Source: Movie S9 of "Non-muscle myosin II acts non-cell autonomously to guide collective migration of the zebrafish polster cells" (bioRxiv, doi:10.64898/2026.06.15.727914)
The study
The authors ask what non-muscle myosin II does in the polster, a group of mesendoderm cells that migrates collectively towards the animal pole during zebrafish gastrulation. They use dominant-negative kinases (DN-MLCK, DN-ROCK) to inhibit myosin II activation.

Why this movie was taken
It belongs to laser-ablation tests of mechanical tension in actin-rich protrusions, using the movement just after the cut as a proxy. Cells express Lifeact-mCherry (F-actin), shown in a colour scale that appears to run from dark purple (low) to yellow-white (high). Five panels, left to right: cut next to the cell without damaging it; cut in a non-protrusive part of the cell; cut across a protrusion in a wild-type, a DN-MLCK and a DN-ROCK cell. Red arrowheads before the cut are not explained but presumably mark the target. The ablated area was 3 × 7 µm. Two-photon imaging, about 0.3 s per frame, ten frames before ablation; the printed clock is in seconds, from -2.7 to 0.9 in the usable frames. The scale bar length is not stated for this movie.

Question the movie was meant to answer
How does the cell move, if at all, immediately after the cut, and does this differ with cut position or myosin inhibition?

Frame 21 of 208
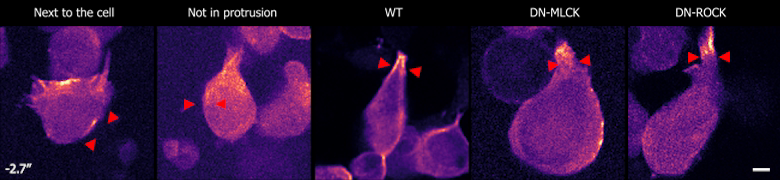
Polster cells pull themselves toward the animal pole using actin-rich protrusions, and these five, still uncut, are each polarised with F-actin concentrated at one end. Lifeact is strongest in the broad, spiky front of the first cell and in the tapered extensions of the other four, while the cell bodies are dimmer with a thin, patchy cortex. In migrating cells generally, actin polymerisation pushes the front outward, adhesions to neighbours or substrate anchor it, and myosin II, activated when MLCK or ROCK signalling raises light-chain phosphorylation, pulls on the actin network. An anchored, contracting protrusion should therefore be under tension, and severing it should let the cell body spring backward within a second or so.

The two control cuts, beside a cell and through a cell body, test whether the laser itself or damage elsewhere causes movement. The other three target the protrusion: just behind the bright tip in the wild-type cell, across the neck in the DN-MLCK cell, and at the rear end of the actin bundles in the DN-ROCK cell, whose true tip lies outside the field. The DN-MLCK and DN-ROCK cells still have Lifeact-rich protrusions, so these two cells at least can build them with myosin activation inhibited. The DN-MLCK cell looks rounder and its protrusion stubbier than the slender wild-type cell, but single cells may simply vary. Tension cannot be read from shape or Lifeact level; these frames provide the baseline for measuring recoil.

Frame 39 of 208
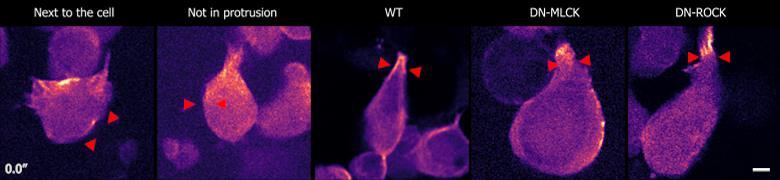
All five cells hold still over the 2.7 s before the cut: bodies, protrusion necks and tips keep their outlines, and Lifeact stays concentrated in the same places. Even the small side projection below the DN-ROCK protrusion persists. The fine F-actin texture in that protrusion varies from frame to frame, but without a consistent direction, so it could be filament turnover or just noise in fast imaging.

This stillness is expected whether or not the protrusions are under tension. A protrusion pulled by myosin and held by its adhesions would be in near balance, and a slack one would also look still. Actin-driven advance in migrating cells is typically micrometres per minute, too slow to show here. The baseline therefore means that a clear body displacement within the next few frames could be attributed to the cut rather than to ongoing migration. The 0.0 s frame, the tenth, still shows every cell intact, so it appears to be the last one before ablation.

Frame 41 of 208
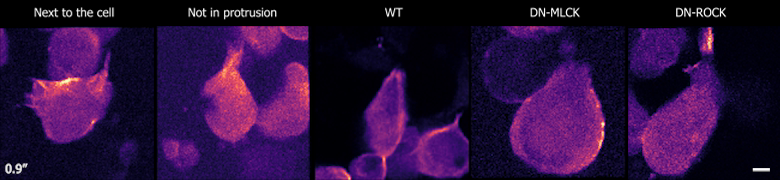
The wild-type cell body springs back a little as its protrusion is cut. Between 0.0 and 0.9 s its flanks, cytoplasm and rear junction all shift rearward together by about 1.5% of the cell's length, roughly a tenth of the scale bar. That is small, but about ten times the jitter before the cut. The cell pressed against its rear shifts with it by a little over half as much, while the large neighbour hardly moves, so this is not the field drifting. The cell also loses its Lifeact-rich tip and ends at about the lower edge of the ablated zone, so most of its visible shortening is lost or bleached actin rather than recoil.

The DN-MLCK cell keeps only a faint remnant of its tip, yet its body does not move back; the flank beside the cut bulges slightly forward. The DN-ROCK cell keeps a bright distal protrusion beyond a dim gap, and its body moves back by at most a fifth of the wild-type distance. Both fit low tension, as expected if myosin generates it, though one cell each cannot prove that.

The cell cut beside does not recoil. The body cut opens a notch in the flank and shifts the body by about a third of the wild-type distance or less, so laser damage alone causes little displacement. No image falls between 0.0 and 0.9 s, so the speed of the recoil is unresolved.

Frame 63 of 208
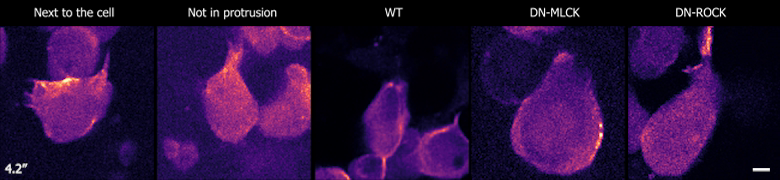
The wild-type cell is now retracting from its cut: after the small recoil its front draws back steadily between about 1 and 4 s, by roughly a tenth of the cell's original length, while its rear moves much less, so the cell shortens. This fits a contractile cortex pulling in once its anchored protrusion is lost. Calcium entering through the wound could also trigger contraction, and this phase is slower than an immediate elastic recoil.

The myosin-inhibited cells do not retract like this. The DN-MLCK cell regains Lifeact signal through its neck by about 1.8 s, and its tip then brightens, though to less than half its level before the cut. Part of its loss was therefore probably bleaching, refilled by diffusing Lifeact, or a wound that closed. The DN-ROCK cell's dim gap narrows as F-actin in the distal piece extends toward the body, but the gap never reaches its former brightness, so the actin there remains interrupted while a faint strand still joins the two parts. If these cuts left cytoplasm or membrane continuous, their stillness says less about tension.

The body-cut cell loses its notch by about 2.4 s, probably through similar refilling or repair, and keeps its protrusion. The cell cut beside is unchanged.

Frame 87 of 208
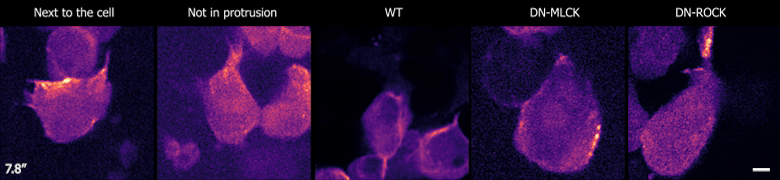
The wild-type cell is still shortening nearly 8 s after its protrusion was cut. Its front draws back by roughly another tenth of the cell's length and becomes blunter, with Lifeact along its rim, while the rear stays almost in place, next to a thin F-actin-rich link to the cell behind. After the small initial recoil this retraction is gradual. That fits a contractile cortex pulling against viscous cytoplasm, or wound-triggered contraction, better than a purely elastic snap, though slow viscoelastic relaxation could look similar.

The DN-MLCK and DN-ROCK cells nearly hold their length. The DN-MLCK tip draws back only slightly, but its body narrows by about a tenth and its cytoplasmic Lifeact has begun to dim. The DN-ROCK distal piece stays bright beyond a dim neck. This contrast fits myosin activation driving the wild-type retraction, but incomplete cuts could also explain it.

The cell cut beside keeps its shape. The body-cut cell keeps its outline and protrusion, but a faint haze of Lifeact now spreads from the wounded flank and the body is dimming. Cytoplasm may be leaking there, or membrane lifting off the cortex, so the closed notch does not mean the wound is without consequence.

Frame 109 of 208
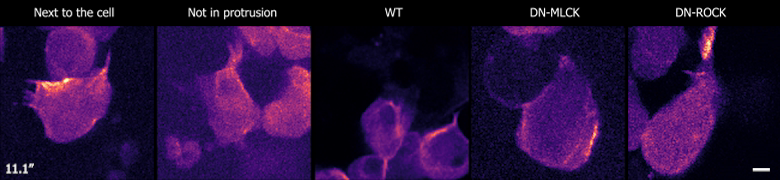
The wild-type cell is still pulling its front inward 11 s after the cut. Its F-actin-rich front rim moves back by a little under a tenth of the cell's length, while the rear stays joined to its F-actin link. The rim now curves closely over a darker, Lifeact-poor oval, probably the nucleus. The retreat has slowed only mildly, to about two-thirds of its pace in the first seconds. Sustained active contraction, either pre-existing or triggered by the wound, fits this well, but a slow passive relaxation is not excluded.

A faint haze of Lifeact widens ahead of the rim. It might be actin-poor cytoplasm left as the cortex pulls away from the membrane, like a bleb, or material leaked from the damaged protrusion. What retracts may therefore be mainly the cortex rather than the whole cell edge.

The other cut cells are no longer still. The body-cut cell shows a similar haze along its wounded flank and a sharper line of F-actin on the opposite side, although its protrusion remains. The DN-MLCK cell is shrinking from its rear and flank and has lost almost a third of its cytoplasmic Lifeact. The front of the DN-ROCK body begins to draw away from the bright distal piece. Only the wild-type front retreats far, but such late movement is not a direct readout of the tension before the cut.

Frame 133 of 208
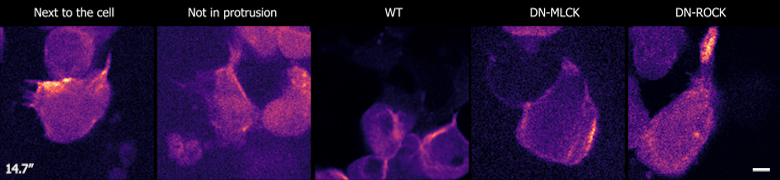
The wild-type cell is still rounding up nearly 15 s after the cut, and its actin cortex and its edge no longer coincide. Its bright F-actin band draws toward the rear by almost another tenth of the cell's length, at much the same pace as in the previous interval, leaving the cell about half its original length. Dimmer cytoplasm now bulges along the far side of the band, so the rim is, at least there, an actin band inside the cell outline. It could be contracted cortex pulled off the membrane, or a fold of cortex seen in this optical section. A faint sliver of signal sharpens at the edge of the haze as the cell withdraws, perhaps adherent membrane left behind, though a neighbour could produce it.

The other wounded cells change too. The DN-MLCK cell is about 15% shorter and narrower than at 4 s, with its rear drawn forward and its cytoplasmic Lifeact down by a third. The body-cut cell contracts away from a cloud of dim material on its wounded flank, F-actin lining the opposite side, and its protrusion thins. The DN-ROCK body recedes from its bright distal piece, so the dim gap widens, but it neither dims nor shrinks much. The cell cut beside is unchanged. The wild-type cell collapses most and from its cut end, which fits myosin-driven contraction, but slow contraction and loss of Lifeact also follow a cut in the body.

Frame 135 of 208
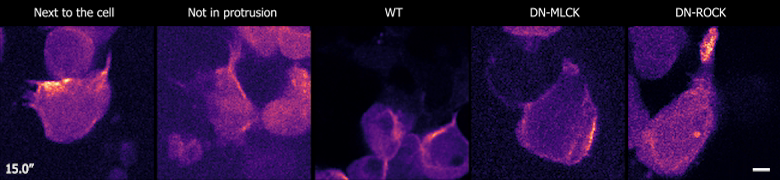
No cell visibly moved during this single 0.3 s step. The wild-type actin band stays where it was, as expected, since earlier intervals took several seconds to shift it by a tenth of the cell's length. One frame cannot show whether it has stopped.

The DN-MLCK cell keeps a strong F-actin bundle along one rear flank, a fainter streak inside it and a thin spike at its shoulder. The bundle holds its position, and small differences in brightness and in the spike's visible length are within imaging noise. So this cell retains a dense local actin cortex although its cytoplasmic Lifeact is a third lower than before the cut, and its front has not collapsed as the wild-type front did. Reduced myosin pulling on that actin is one possibility, but Lifeact reports filaments, not motor activity, and an incomplete cut remains possible. The DN-ROCK distal piece and both control cells also stay in place over this step.

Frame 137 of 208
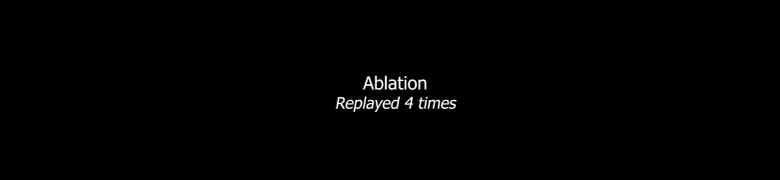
No cell is visible now, because a title card announces that the ablation will be replayed four times. The record therefore ends 15 s after the cut, with the wild-type cell rounded up behind its F-actin band, the DN-MLCK cell smaller and dimmer but still tapered to its tip, and the DN-ROCK body drawn slightly back from its bright distal piece. Whether the wild-type contraction would have stopped, or the cell would have built a new protrusion, is not shown.

The replays should show the same five cuts again, so they add no new cells and each condition still rests on one example. They are useful because tension already stored in a protrusion is released at once, before a wound response such as calcium-triggered contraction has had much time to build; in Drosophila tissue, initial recoil speed is taken as proportional to the tension just before the cut (PMC10366990). The slow wild-type collapse I followed over many seconds mixes the two, so the small shift of the wild-type body in the first frame after the cut is the better test of myosin-dependent tension.

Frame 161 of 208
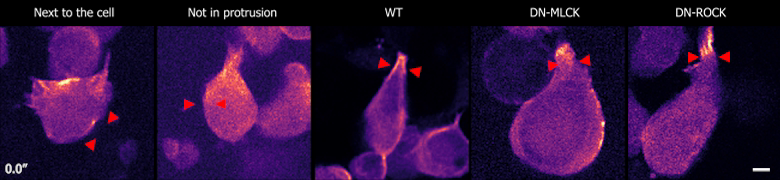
The replay returns to the moment before the cut, so the wild-type cell is again slender and extended, and all five protrusions are intact. These are the same cells, not a recovery or new examples.

In the wild-type cell, F-actin runs along both flanks and converges on a bright tip. This continuous cortex could carry tension from the anchored tip toward the rear. The target lies just behind that tip, so removing the severed piece alone cannot explain the later shortening.

The DN-MLCK target crosses the neck below a rounded, Lifeact-rich tip, and the DN-ROCK target lies where several parallel actin bundles end in a dimmer neck. The marked cuts span the full visible width of all three protrusions, but a thicker protrusion could leave actin uncut above or below the optical section, a possible alternative to low tension. The body-cut target lies on a flank with less Lifeact than the protrusion, so that control severs less F-actin as well as a different part of the cell.

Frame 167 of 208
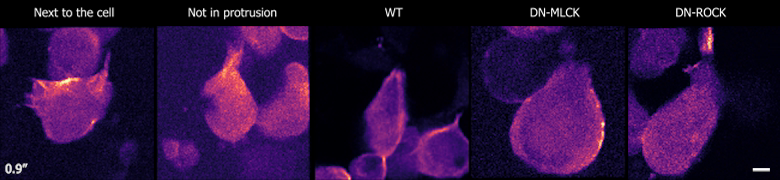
The ablation has now opened a break in the actin where each protrusion was targeted, and the wild-type body recoils slightly within 0.9 s. Its flanks and rear junction move rearward together by about 1.5% of the cell's length. A shift of the whole body, including parts far from the laser, is better explained by tension released from the protrusion than by lost signal. The cell also loses its bright tip and now ends about where the cut was aimed, and loss of the tip's actin, or bleaching of its Lifeact, accounts for most of its apparent shortening. The slow collapse followed earlier comes mostly after this time.

The DN-MLCK cell's tip survives as a faint remnant over its far part, and its flank patches hold position. That tip lies beyond the target, so it may have leaked Lifeact or been bleached. The DN-ROCK distal piece stays bright across a dim gap, with its side projection almost unmoved.

The body-cut cell is notched at the target and keeps its protrusion, with only a marginal body shift, and the cell cut beside is unchanged. In these five cells the early recoil is therefore confined mainly to the wild-type protrusion cut, as myosin-dependent tension would predict, but it would need measured displacements across many cells.

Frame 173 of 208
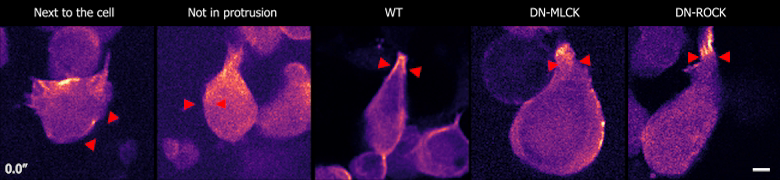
The loop has returned all five cells to their uncut state at 0.0 s, so the restored protrusions are not repair. This back-to-back comparison makes recoil easier to judge. In the wild-type cell the tip is missing at 0.9 s, and the flank corner and rear junction both lie slightly further back than before, by about the same small distance. F-actin loss or bleaching at the target still explains most of the early shortening, but the body as a whole has also slid rearward.

In the DN-MLCK cell, the mottled F-actin of the intact tip runs smoothly into the neck. By 0.9 s most of that signal is gone and the neck ends in a blunt shoulder near the target, while the bright flank patches barely shift. The DN-ROCK bundles keep their signal beyond the cut. The laser therefore affected the two tips differently, perhaps through unequal bleaching, leakage or filament damage, so their similar stillness may not reflect equivalent cuts. The replay adds no independent evidence about tension.

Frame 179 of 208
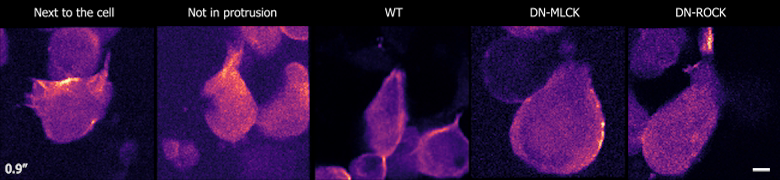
The second replay severs the same five cells again, and actin signal disappears locally at each cell-directed target. In the wild-type cell, the F-actin tip is lost and the body now ends at the cut line, about 15% shorter, while its rear junction and flank corner slide back together by only about a tenth of that shortening. The recoil is thus real but small; a large one would have carried the new end well behind the target. Its attachment to the cell behind, which moves with it, probably resists the recoil.

The DN-MLCK neck also ends at the target, but its shoulder is marginally wider rather than drawn back, and the flank patches stay fixed. Its faint remnant overlaps the far part of the former tip, perhaps slightly beyond, so a small forward shift of that piece cannot be excluded. The DN-ROCK distal piece and side projection hold, with a dim gap between them and little movement of the body.

In the body-cut cell, the notch is confined to the flank, probably local wounding or bleaching, with almost no displacement of the body. The cell cut beside is unchanged, so nearby laser exposure alone does not move it. The early difference favours tension in the wild-type protrusion, with one cell per condition.

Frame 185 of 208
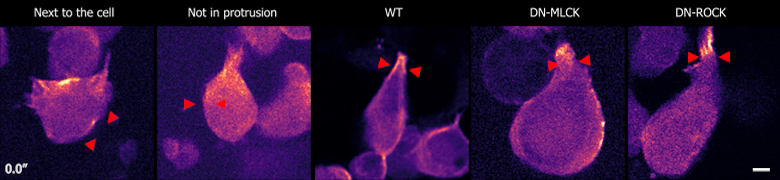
The cells have not changed biologically over this interval: the 0.9 s cut state is held, then the loop returns to 0.0 s, so the reappearing tips are neither regrowth nor repair.

The back-and-forth does refine the DN-MLCK cell. Before the cut, its Lifeact-rich tip narrows into a neck with a concave flank. At 0.9 s that flank is straighter and fuller, while the cortical F-actin patches lower on the cell shift only slightly. Cytoplasm pushing on a cortex weakened by the wound could produce this, as could mild relaxation after the cut. So this cell is not entirely still, but it moves outward beside the cut rather than back from it. The faint remnant reaches a little beyond the former tip, which could be forward movement of the severed piece or leaked Lifeact.

The wild-type end lies at the target, and its body and rear junction sit slightly further back after the cut than before it. The DN-ROCK body and the cell cut beside show no comparable shift, and the body-cut cell only a marginal one.

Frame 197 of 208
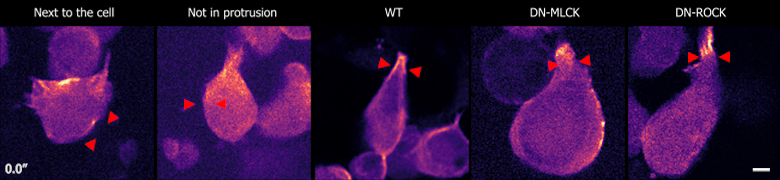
The cells show no new behaviour here: the loop has passed through the 0.9 s cut state a third time and all five are again at 0.0 s, the last moment before the cut. The stillness of that view is a single repeated time point, so it says nothing about force balance or actin turnover.

The view does sharpen what the laser is about to sever in the wild-type cell. Two Lifeact-rich flank bundles converge under a small, bright cap, and the target crosses both, with less F-actin in the cytoplasm between them. If the tip is anchored, these bundles are probably the main path carrying cortical tension to the body, so a complete cut would interrupt most of it at once. In the DN-ROCK cell the target instead lies at the rear ends of several parallel bundles, where they give way to a dimmer neck, so fewer filaments may link the protrusion to the body there. The weaker response of that cell could thus reflect what was cut as well as low myosin tension.

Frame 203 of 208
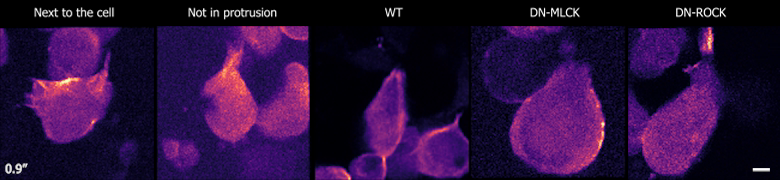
The last replay repeats the same cuts, and the polster cells again lose F-actin at the cell-directed targets within 0.9 s. The wild-type cell loses its cap and ends at the target, with its whole body, flank corner and rear junction shifted slightly rearward. The DN-ROCK distal piece keeps its bundles beyond a short gap, close to the body and its nearly unmoved side projection. Wide recoil would have opened that gap further.

The DN-MLCK cell loses its mottled F-actin on both sides of the target, including the neck below it, while its flank patches hardly move and its shoulder fills out. Damage or bleaching therefore probably spread beyond the intended line. A weakened cortex yielding to cytoplasmic pressure could explain the fuller shoulder.

The body-cut cell gains a flank notch with at most a marginal shift, and the cell cut beside keeps its shape. The immediate recoil, small as it is, appears clearly only after the wild-type protrusion is cut, consistent with tension that depends on myosin activation. The later wild-type collapse is more conspicuous but can also involve a wound response, and one cell per condition cannot separate cell-to-cell variation from the effect of inhibition.

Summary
Polster cells extend actin-rich protrusions toward the animal pole. If a protrusion is anchored and myosin II contracts its actin, it should carry tension that is released when cut. From -2.7 to 0.0 s all five cells held still, which fits either a balance of forces or slackness. By 0.9 s Lifeact was lost at the cell-directed targets. The wild-type cell lost its tip and its whole body shifted slightly rearward. The DN-MLCK tip faded to a remnant and the DN-ROCK protrusion stayed bright beyond a dim gap, without a comparable shift of either body.

The wild-type front then drew back from about 1 s to 15 s, slowing only mildly, until the cell was about half its original length and rounded up behind an F-actin band. The DN-MLCK cell regained some neck signal by about 1.8 s, then dimmed by a third and became about 15% shorter and narrower between 4 and 15 s. The DN-ROCK gap never regained its brightness and widened late as the body front receded. The body-cut cell lost its notch by about 2.4 s, but from about 6 s a haze spread from the wounded flank, the cell dimmed and it contracted away from that side, keeping a thinner protrusion. The cell cut beside held its shape. Frames after the title card replay the same cuts.

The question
Answered for these five cells, not in general. Immediately after the cut (0.0 versus 0.9 s, frames 39 and 41, replayed at 173 and 203), the wild-type body moves rearward by about 1.5% of its length, roughly a tenth of the scale bar and about ten times the jitter before the cut. Flanks and rear move together, the cell behind follows partly, and the large neighbour hardly moves, so neither lost tip signal nor field drift explains it. The DN-ROCK body shifts by at most a fifth as much, the DN-MLCK body does not move back (its flank bulges slightly forward), the body-cut cell shifts by about a third as much or less, and the cell cut beside does not recoil. This fits tension in the protrusion that depends on myosin activation and on where the cell is cut. Limits: one cell per condition, no image between 0.0 and 0.9 s, and cuts that may not be equivalent. The slow wild-type collapse (frames 63 to 133) is larger but less specific, since the body-cut and DN-MLCK cells also shrink late, and a wound response may contribute.

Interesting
1. The wild-type F-actin band ends up inside the cell outline by about 15 s, with dim cytoplasm beyond it. The cortex may have detached from the membrane, as in a bleb, or folded. Confidence is moderate for the separation and low for the cause. Imaging a membrane marker with Lifeact in 3D, plus a calcium reporter, would test detachment and a wound response.

2. Cytoplasmic Lifeact falls by roughly a quarter to a third over 15 s in the wild-type, DN-MLCK and body-cut cells, but hardly at all in the DN-ROCK cell or the cell cut beside. Bleaching by imaging should affect all of them, so cytoplasm may leak through wounds that stay open, or the cells may move out of the optical section. The dimming is clear, the cause uncertain. In Dictyostelium, dye leakage from a wound stops within a few seconds and calcium enters at once (PMC4197445). Dye entry and 3D imaging would test whether these wounds stay open.

3. The DN-ROCK distal protrusion keeps its F-actin, which extends toward the body, yet the dim gap persists and widens after about 8 s as the body front recedes. The actin may have been severed while membrane and cytoplasm stayed continuous, and some slow pulling may persist despite DN-ROCK. The gap is clear; severing and the force are uncertain. A membrane marker and a myosin reporter would distinguish these.

